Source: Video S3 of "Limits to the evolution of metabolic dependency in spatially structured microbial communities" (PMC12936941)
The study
The authors mix wildtype Escherichia coli (MG1655-derived, able to make all amino acids) with a mutant that cannot make one amino acid (an auxotroph: methionine, proline or tryptophan). They grow the mixture in flat microfluidic chambers (40 × 40 × 0.8 µm), film single cells, and measure growth with and without supplied amino acid and in different neighbourhoods.

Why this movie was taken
It illustrates the image analysis, showing the segmented version of a chamber also shown in fluorescence and phase contrast. Cyan cells are wildtype (sfGFP label), magenta cells are auxotrophs (mCherry label). Colours are false colours marking cell type in the segmentation, not signal intensity. Chambers were loaded at about 9 wildtype to 1 auxotroph. The chamber is open on one side to a feeding channel; the region nearest that channel (about 8 µm) was cropped in analysis. The caption does not say which auxotroph or whether amino acid was added. 37°C, one frame every 5 min, printed clock 0 to 800 min. Scale bar 5 µm. Single panel.

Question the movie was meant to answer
How do individual cells of the two types grow, divide and change in number and position in a shared chamber over time?

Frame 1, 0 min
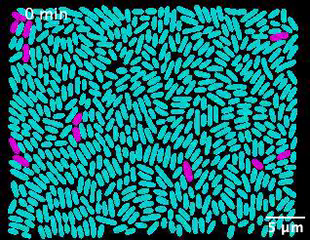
Two *E. coli* types share a chamber about one cell deep, so they grow as a packed sheet. Wildtype cells make every amino acid. Auxotrophs lack one biosynthetic pathway and can build protein, and so elongate and divide, only by importing that amino acid from the medium or from what nearby producers release. In related cross-feeding communities, dense cells take up leaked amino acids within a few micrometres, so an auxotroph's growth depends on its immediate neighbours. Growth also drives movement: each elongating rod pushes the others, and surplus cells leave through the open side, so slower growers risk being displaced. The movie can test whether the auxotrophs keep pace.

The chamber is already full. Several hundred wildtype rods lie in locally aligned patches, as expected of pushing, dividing rods, and their mixed lengths suggest unsynchronised division. Only about 12 auxotrophs are present, roughly 2%, well below the loaded one in ten; either wildtype outgrew them during filling or few entered by chance. Some sit in close pairs or a small corner group, possibly kin, while others are surrounded by wildtype. They look somewhat wider, though separate segmentation of the two labels could cause that. One frame cannot show whether they are growing.

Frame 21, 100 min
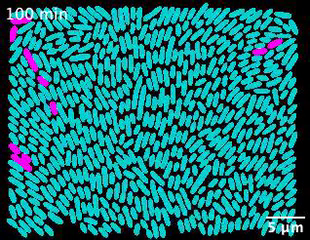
The auxotrophs are growing and dividing, so they are obtaining the missing amino acid, but these frames cannot say whether it comes from the medium or from wildtype leakage. The auxotroph near the right-hand back corner elongates from about 2.5 to 3.6 µm by 60 min, a pace that would double its length in about two hours, and is two cells by 65–75 min; one below the opposite corner splits by 50 min, and the wall pair becomes about four cells by 85–100 min. Auxotroph growth is uneven, since two cells jammed in the back corner barely change.

Growth throughout the sheet pushes cells toward the open side, faster closer to the exit. A small gap among central wildtype cells doubles its distance from the back wall in about 45 min. Rods near the side walls lag and converge into this fast central lane, so the whole sheet doubles more slowly, in about an hour. This flow probably also aligns the central rods. The mid-chamber pair and the two right-hand auxotrophs are carried out by 70 min; one more, already racing outward at over 2 µm per frame, leaves by 15 min. Division roughly offsets these losses, leaving about 11 auxotrophs, the survivors lying along the walls and back.

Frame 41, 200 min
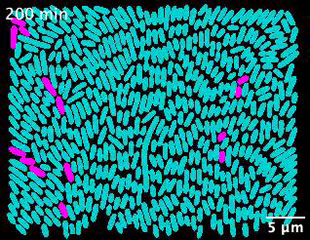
The auxotroph lineages keep dividing inside a flowing wildtype majority. Both sisters near the right side lengthen from about 1.9 to 3 µm and divide between about 170 and 200 min, making four cells. They were born around 65–75 min, so their cycle is roughly two hours. Over the same 100 min the sheet carries this lineage to almost three times its original distance from the back wall, which fits a surrounding doubling time near an hour. These few auxotrophs therefore probably grow more slowly than their neighbours, perhaps limited by amino acid supply.

One back-corner cell also divides by about 160–165 min, so that pair was slow, not arrested. The long left-hand cell divides too, while a mid-left auxotroph is flushed out just after 160 min. Births outpace loss, leaving about 14. Flow strings kin apart toward the exit, and wildtype cells now separate the right-hand sisters.

A central wildtype rod roughly doubles to nearly 10 µm without visibly dividing, suggesting filamentation, meaning growth continues while septation fails.

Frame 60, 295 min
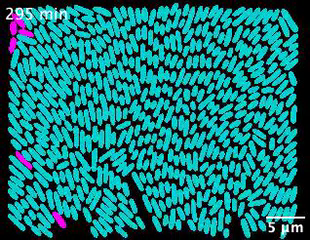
Outflow now removes the auxotrophs faster than they divide. They fall from about 14 to six, and I see only one clear division, when the long corner cell becomes two by about 250 min. The rear cell of the right-hand upper pair is carried from about 9 to 18 µm from the back wall in 50 min. Side rods converge into this lane, so the sheet as a whole doubles more slowly, in about 65 min. The leading cell of that pair jumps ahead by about 5 µm between 240 and 250 min, so a slip, not only growth, separates these sisters. The upper pair lives about 85 min without visibly dividing and all four right-hand cells exit by 280 min, which supports slower auxotroph growth; the lower pair leaves too soon to tell. The slight gain in the earlier note was temporary.

Position decides which lineages persist: the corner group and one wall cell barely move, because flow is weakest there, while the wall cell's two inner companions are swept off, one leaving by 295 min.

The wildtype filament reaches about 12 µm by 250 min without dividing. By 260 min a gap of its shape replaces it, but phase contrast of the same chamber still shows the long rod inside that gap. The cell was therefore dropped by segmentation and did not lyse.

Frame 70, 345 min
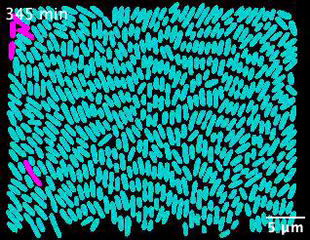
The last exit-side auxotroph is swept out by about 300 min, leaving five, all in the back corner or near the side wall. These survivors are still growing. The cell near the wall lengthens from about 3.2 to 3.9 µm in 50 min without dividing, a doubling time of roughly three hours, against about 65 min for the wildtype sheet. This direct measure supports slower auxotroph growth, although it rests on one cell. The lowest corner cell also lengthens and slides slightly along the wall, and I see no clear division.

Slow flow at the wall keeps them: the cell near it drifts only about 2 µm, slightly inward, while the central sheet is replaced. If it moves further inward, it will probably be carried out faster.

The disordered wildtype patch is pushed out and replaced by rows of rods lying mostly along the flow. The filament leaves with it by about 310 min. A second gap among the crosswise rods behind it, which is truly empty in part, closes and exits over the next 15–20 min.

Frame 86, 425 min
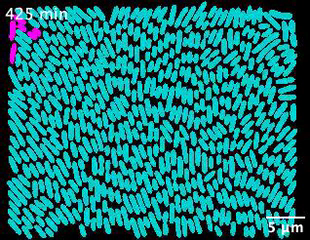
The last auxotroph outside the corner group divides, but outflow removes both daughters. It reaches about 4.4 µm by 370 min and is two cells of about 2 µm by 380 min. Its slow elongation was therefore a long division cycle rather than arrest. As predicted, drifting away from the side wall takes it into faster flow. The leading daughter moves into the exit margin by 395–400 min and its sister follows, reaching the edge at about 420 min and gone by 425 min. Division clearly did not save the lineage.

Auxotrophs now survive only in the back corner, where the two walls shelter them. They are still growing slowly: the lowest lengthens slightly over 80 min, while the innermost mass separates from its neighbours by 425 min, probably after a division, though merged outlines prevent a firm count. The wildtype sheet turns over meanwhile. The separated cells are now the likeliest to be pushed out, because wildtype growing behind them would carry them into the flow.

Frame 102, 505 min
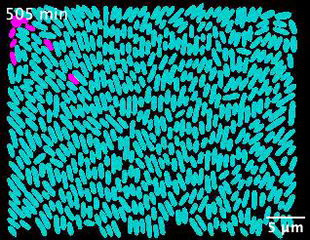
The corner auxotrophs recover in number while seeding cells into the outflow. The mass that had separated by 425 min resolves into two cells by 450 min, and wildtype growth behind and between them carries them toward the exit, as predicted. Their spacing roughly triples to about 5 µm by 505 min, and the leading cell nearly doubles its distance from the back wall in about 40 min. Neither visibly divides in that time, so the sheet is again stretching the lineage faster than it multiplies.

Along the sheltered side wall, the lowest auxotroph divides by about 475–480 min. It was born when the long corner cell divided around 250 min and grew only from about 2 to 3 µm since, so its cycle lasts nearly four hours. The rod above it probably divides too, and another cell emerges from the corner mass by 505 min, bringing the count to about eight, though merged outlines leave this uncertain.

The corner thus acts as a refuge: slow flow lets slow growers persist there and release descendants that are likely to be flushed out.

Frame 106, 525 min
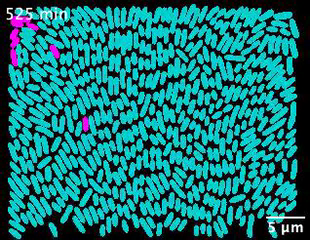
The wildtype sheet's outflow is uneven, and a local slip carries the leading auxotroph well away from its kin. Until 520 min this cell drifts at a pace that would double its distance from the back wall in about 40 min, as before. It then moves about 3 µm within 5 min, reaching about 15 µm. The wildtype rods just behind and beside it advance only about 0.7–1.2 µm, and a small gap opens behind it, so it breaks away from its neighbours; rods nearer the exit may have jumped with it. Growth pressure released by a shift of cells ahead is a likely cause, but it is not seen directly. Short displacements are therefore a poor measure of growth rate. The auxotroph rotates to lie along the flow but remains near 2 µm and does not divide. Its companion, nearer the corner, advances only about 1 µm, so the distance between them nearly doubles to about 10 µm.

The corner auxotrophs hold their place at about eight, without a clear division. The lowest wall cell lengthens slightly and the gaps in its column close, consistent with slow growth in sheltered flow.

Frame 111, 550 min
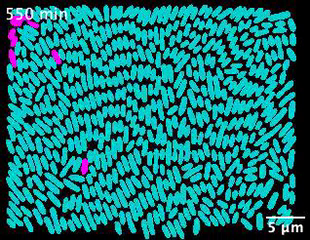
Steady wildtype growth, not another surge, now carries the leading auxotroph outward. It moves from about 15 to 21 µm from the back wall in 25 min, mostly 0.7–1.6 µm per frame. This fits a sheet doubling time near an hour and supports the earlier 3 µm jump as a brief slip. Yet the cell remains close to 2 µm long and does not divide, so the flow will probably expel it within about 30 min, before it leaves descendants.

Its companion, nearer the corner, advances less than 1 µm, and wildtype growth between them widens their separation from about 10 to 15 µm. It may have lengthened slightly, but the change is near the limit of the segmentation.

The corner auxotrophs stay at about eight with no clear division. A gap reopens above the lowest wall cell, so the earlier closing of gaps was weak evidence of growth; small shifts or outline changes could explain both.

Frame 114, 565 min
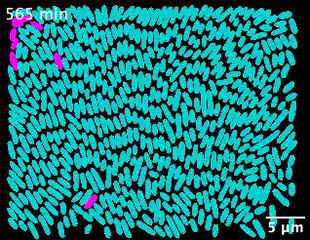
The wildtype sheet keeps pushing the leading auxotroph toward the exit, and faster as it gets closer, because more growing cells now lie behind it. It moves from about 20.5 to 25 µm from the back wall in 15 min, its steps rising from roughly 1 to nearly 2 µm per frame. This is the usual pace of the fast central lane, where distances double in about 50 min although the whole sheet grows more slowly, so no new slip is needed to explain it. The cell swings oblique to the flow together with the wildtype rods beside it, so local crowding probably turned it. It is at most slightly longer, still undivided, and likely to be expelled within about 15 min.

Its companion advances only about 0.5 µm, and their separation grows from about 15 to 18 µm. It again looks slightly longer, about 2.1 to 2.4 µm, which modestly supports slow growth.

The corner auxotrophs remain at about eight without a clear division, although the one on the back wall edges slightly away from the corner mass.

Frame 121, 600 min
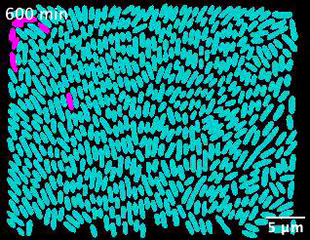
Wildtype growth expels the leading auxotroph and then takes its companion into the flow. As predicted, the leader leaves: it turns back along the flow, moves about 1 and then 2 µm per frame, and is gone by 580 min without dividing. Its companion had been nearly stalled, advancing only about 0.7 µm by 575 min. It then moves roughly 1.5 µm in one frame, slows, and proceeds at about 1 µm per frame, from 7 to 12 µm from the back wall overall. The start probably reflects release from a local jam, while the later drift fits wildtype growth behind it. The companion stays undivided and near 2.3–2.4 µm through this interval. It was about 1.6 µm when it first resolved near 450 min and 1.9 µm at 525 min, so the lengthening was real but slow, with a doubling time of very roughly four hours.

In the sheltered corner, the detached auxotroph slides about 1 µm further along the back wall, and the mass behind it extends the same way, probably by growth. The lowest wall cell lengthens slightly at most. I see no clear division.

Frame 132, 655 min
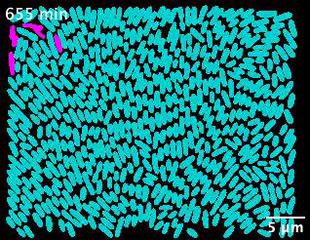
Outflow removes the second auxotroph released from the corner, again before it divides. It is carried from about 12 to 25 µm from the back wall by 635 min and is gone by 645 min. Its first 5 µm take only 10 min, too fast for local growth alone: rods ahead of it jump too while those on the wall side hardly move, so a patch slips along its edge. Afterwards it keeps the pace of the fast central lane. It swings crosswise and then back along the flow, probably turned by this shear. It lengthens only from about 2.4 to 2.7 µm on the way, so it grows but far too slowly to divide before leaving.

The corner supplies the next candidate. The detached auxotroph turns toward the flow, moves from about 2.7 to 4.6 µm from the back wall and lengthens from about 1.9 to 2.5 µm. Behind it, the back-wall mass resolves into a rod and an oblique cell lying side by side, whether by division or by separation of existing cells. The lowest wall cell lengthens from about 2.7 to 3 µm, supporting slow growth in shelter. I can resolve only six or seven auxotrophs, so the earlier count of eight was probably uncertain by one or two.

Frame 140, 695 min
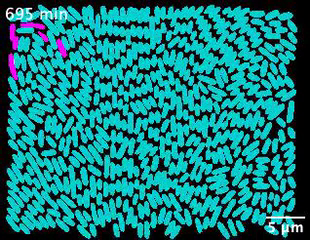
The corner auxotrophs grow slowly and none is lost, while the wildtype sheet beyond them keeps turning over. The lowest wall cell lengthens from about 3 to 3.5 µm in 40 min. Since its birth around 480 min it has grown only from about 2 to 3.5 µm, a doubling time of roughly four hours, against about 70 min for the sheet. I have seen no clear division in it since then, so its cycle probably exceeds three and a half hours. The back-wall rod also lengthens, and the short oblique cell beside it becomes clearly separate by 695 min. The two already lay side by side at 655 min, so this is parting rather than a new division. About six auxotrophs are resolvable.

The detached auxotroph advances only about 0.6 µm, to roughly 5.3 µm from the back wall, and stays near 2.5 µm long. Its predecessor also stalled near here before being released, so local crowding or slow growth behind it probably holds it for now. The lower end of the lowest wall cell tilts slightly away from the side wall, which could begin to expose it to faster flow.

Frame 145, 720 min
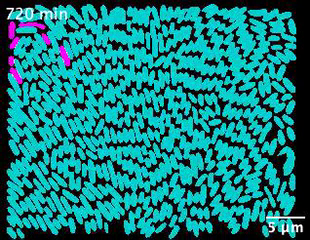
The lowest wall auxotroph finally divides, completing a cycle of nearly four hours. It is still one rod of about 3.3 µm at 705 min and two cells by 710 min. Its slow elongation was therefore a long division cycle rather than arrest, in line with limited amino acid supply. The daughters look unequal, about 1.1 µm at the wall and 2.3 µm below. *E. coli* normally divides near midcell, so the wall outline is probably clipped, though an off-centre division is possible. The lower daughter tilts further inward, which may expose it to faster flow.

Above them, the two touching wall auxotrophs become distinct as the lower one turns oblique; this looks like parting rather than a new division. About seven auxotrophs are now resolvable, and none is lost.

The detached auxotroph resumes a slow drift, from about 5.3 to 6.3 µm from the back wall, with little lengthening. It has not yet surged as its predecessors did, while wildtype rows nearer the exit keep turning over.

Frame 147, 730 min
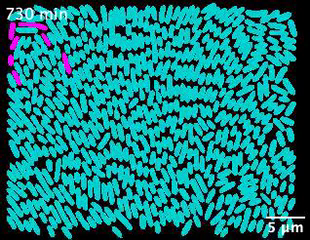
Wildtype growth now carries the detached auxotroph outward at the pace of the sheet, so its hold near the corner has ended. It moves from about 6.3 to 7.3 µm from the back wall in 10 min, roughly 0.5 µm per frame and more than twice its previous pace. Wildtype cells in mid-chamber advance at a similar relative rate, doubling their distance in about 50 min as rods from the sides feed into the lane, so no slip is needed. The auxotroph stays near 2.8 µm and undivided. Like its predecessors, it will probably be expelled before it divides.

In the corner all seven auxotrophs remain, with no new division. The new wall daughter's outline jumps between about 1.3 and 1.8 µm within 10 min, too fast for growth, so its length is poorly resolved; its sister is still clearly longer, about 2.3 µm. Clipping at the wall and an off-centre division both remain possible. A wildtype rod lies between the lower daughter and the side wall, so this daughter is losing its wall shelter. The back-wall rod may lengthen slightly, near the limit of the segmentation.

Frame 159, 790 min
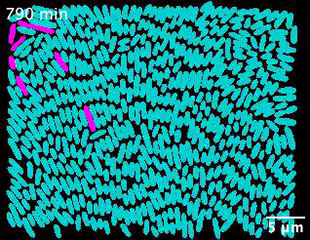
The auxotrophs keep growing but do not divide or leave: all seven remain, and several have lengthened over the hour. The back-wall rod goes from about 3.8 to 4.7 µm, the detached cell from 2.9 to 3.5 µm, and the lower daughter from 2.3 to 2.9 µm. These changes build up gradually, so they are more convincing than earlier small ones, and imply doubling times of roughly two and a half to four hours, consistent with scarce amino acid. The oblique cell beside the rod goes from about 2 to 3 µm, apparently faster, though part of this may be its outline becoming free of its neighbours. The back-wall rod shows no gap along its mCherry label, but two unresolved cells cannot be excluded.

Wildtype growth still outpaces them. The detached auxotroph moves from about 7 to 14.5 µm from the back wall, its pace rising smoothly from about 0.5 to 1 µm per 5 min, as expected when more growing cells push from behind. The oblique cell follows, reaching about 7 µm, and wildtype between them doubles their separation to about 8 µm. The lower daughter moves inward, so it may be the next released.

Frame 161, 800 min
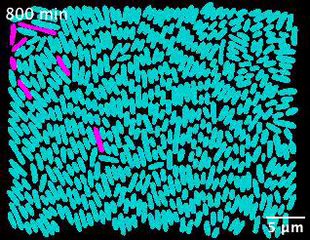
Wildtype growth keeps driving the sheet outward while the auxotrophs neither divide nor leave, so the movie ends with seven, against about 12 at the start. The detached auxotroph moves from about 14.5 to 17 µm from the back wall in two nearly even steps of 1.3–1.5 µm, about the pace of the fast central lane, with no clear slip. It stays near 3.4 µm while the wildtype rod ahead of it swings across the flow, so local shear turns neighbours differently. The oblique cell advances only about 0.5 µm, and wildtype between them widens their separation from about 8 to 10.5 µm. The lower daughter tilts and shifts further inward, continuing to lose its shelter; it is still about half as long again as its sister at the wall (2.9 against 1.9 µm), so their inequality persists. The back-wall rod's outline shortens and then lengthens again, so ten minutes is too short to measure its growth.

Overall, auxotrophs grow but more slowly than the sheet is replaced, and persist only through slow flow in one corner. Scarce amino acid probably limits them, but its source remains undetermined here.

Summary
Wildtype *E. coli* make every amino acid; auxotrophs must import one. Growth in this crowded sheet pushes surplus cells through the open side, so a lineage persists only if it divides as fast as it is displaced or sits where flow is slow. In the fast central lane, distances from the back wall double every 40–50 min, but side rods converge into that lane. Outflow across the full width gives a wildtype sheet doubling of about 60–65 min at first and about 70–75 min late, and wildtype rods followed one by one agree (about 70–80 min). Followed auxotrophs elongate and divide more slowly, with cycles from about two hours (65–75 to 170–200 min) to nearly four, twice in succession for the lowest wall cell (about 250 to 480, then to 710 min).

About 12 auxotrophs at the start become about 14 at 200 min. Outflow then removes the right-hand lineage by 280 min, leaves five auxotrophs by 345 min, and sweeps out both daughters of the last one outside the corner by 425 min. The back-corner group recovers to six to eight cells and releases single cells outward; two leave undivided, by 580 and 645 min. Seven remain at 800 min, two of them already moving outward. Wildtype, initially in disordered patches, aligns along the flow over the first 200 min and stays partly aligned.

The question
The movie answers largely. Both types grow, but auxotrophs do so more slowly: single rods lengthen with doubling times of about two hours early on (0–70 min), two and a half for the right-hand sisters, three for the wall cell (250–370 min), and mostly three to five and a half in the corner group. Divisions are visible by 65–75, 380 and 710 min. Position alone does not explain this, because wildtype around the opposite back corner expands with a doubling time of about 70–85 min. Auxotroph number rises slightly, falls sharply between 200 and 425 min, then partly recovers, and position largely decides which lineages survive (compare 0, 345 and 800 min). Few auxotrophs, merged outlines and cells dropped by segmentation limit certainty. The movie cannot show whether amino acid limits them, or whether it comes from medium or wildtype.

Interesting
Corner refuge: slow growers persist where flow is weakest and seed lineages that are then expelled. Geometry, rather than fitness alone, may therefore set auxotroph frequency; models of open channels likewise favour lineages far from the exits (PMC10718426). I am fairly confident of persistence here, but it is one corner of one chamber. Compare many chambers, rounded corners, and a neutral strain pair with swapped labels.

Long auxotrophs: several reach 3–4.4 µm before dividing, longer than most wildtype neighbours (typically under 2.5 µm), although nutrient-limited *E. coli* are usually smaller, with little further change at very slow growth (PMC6222050). Septation may lag behind elongation. Confidence is moderate, because several were followed through division, but the labels were segmented separately and the longest, at about 5 µm, may be two cells. Measure birth and division lengths in phase contrast with a membrane or FtsZ marker, across amino acid doses.

Slips: cells jump 3–5 µm within 5–10 min (240–250, 520–525 and 600–610 min) while rods directly beside or behind them advance about 1 µm or less, so the sheet sometimes breaks along narrow lines instead of stretching smoothly. I am fairly sure of the displacement, less of the cause, perhaps jams releasing. Image every few seconds, map velocities, and vary exit width or wall friction.

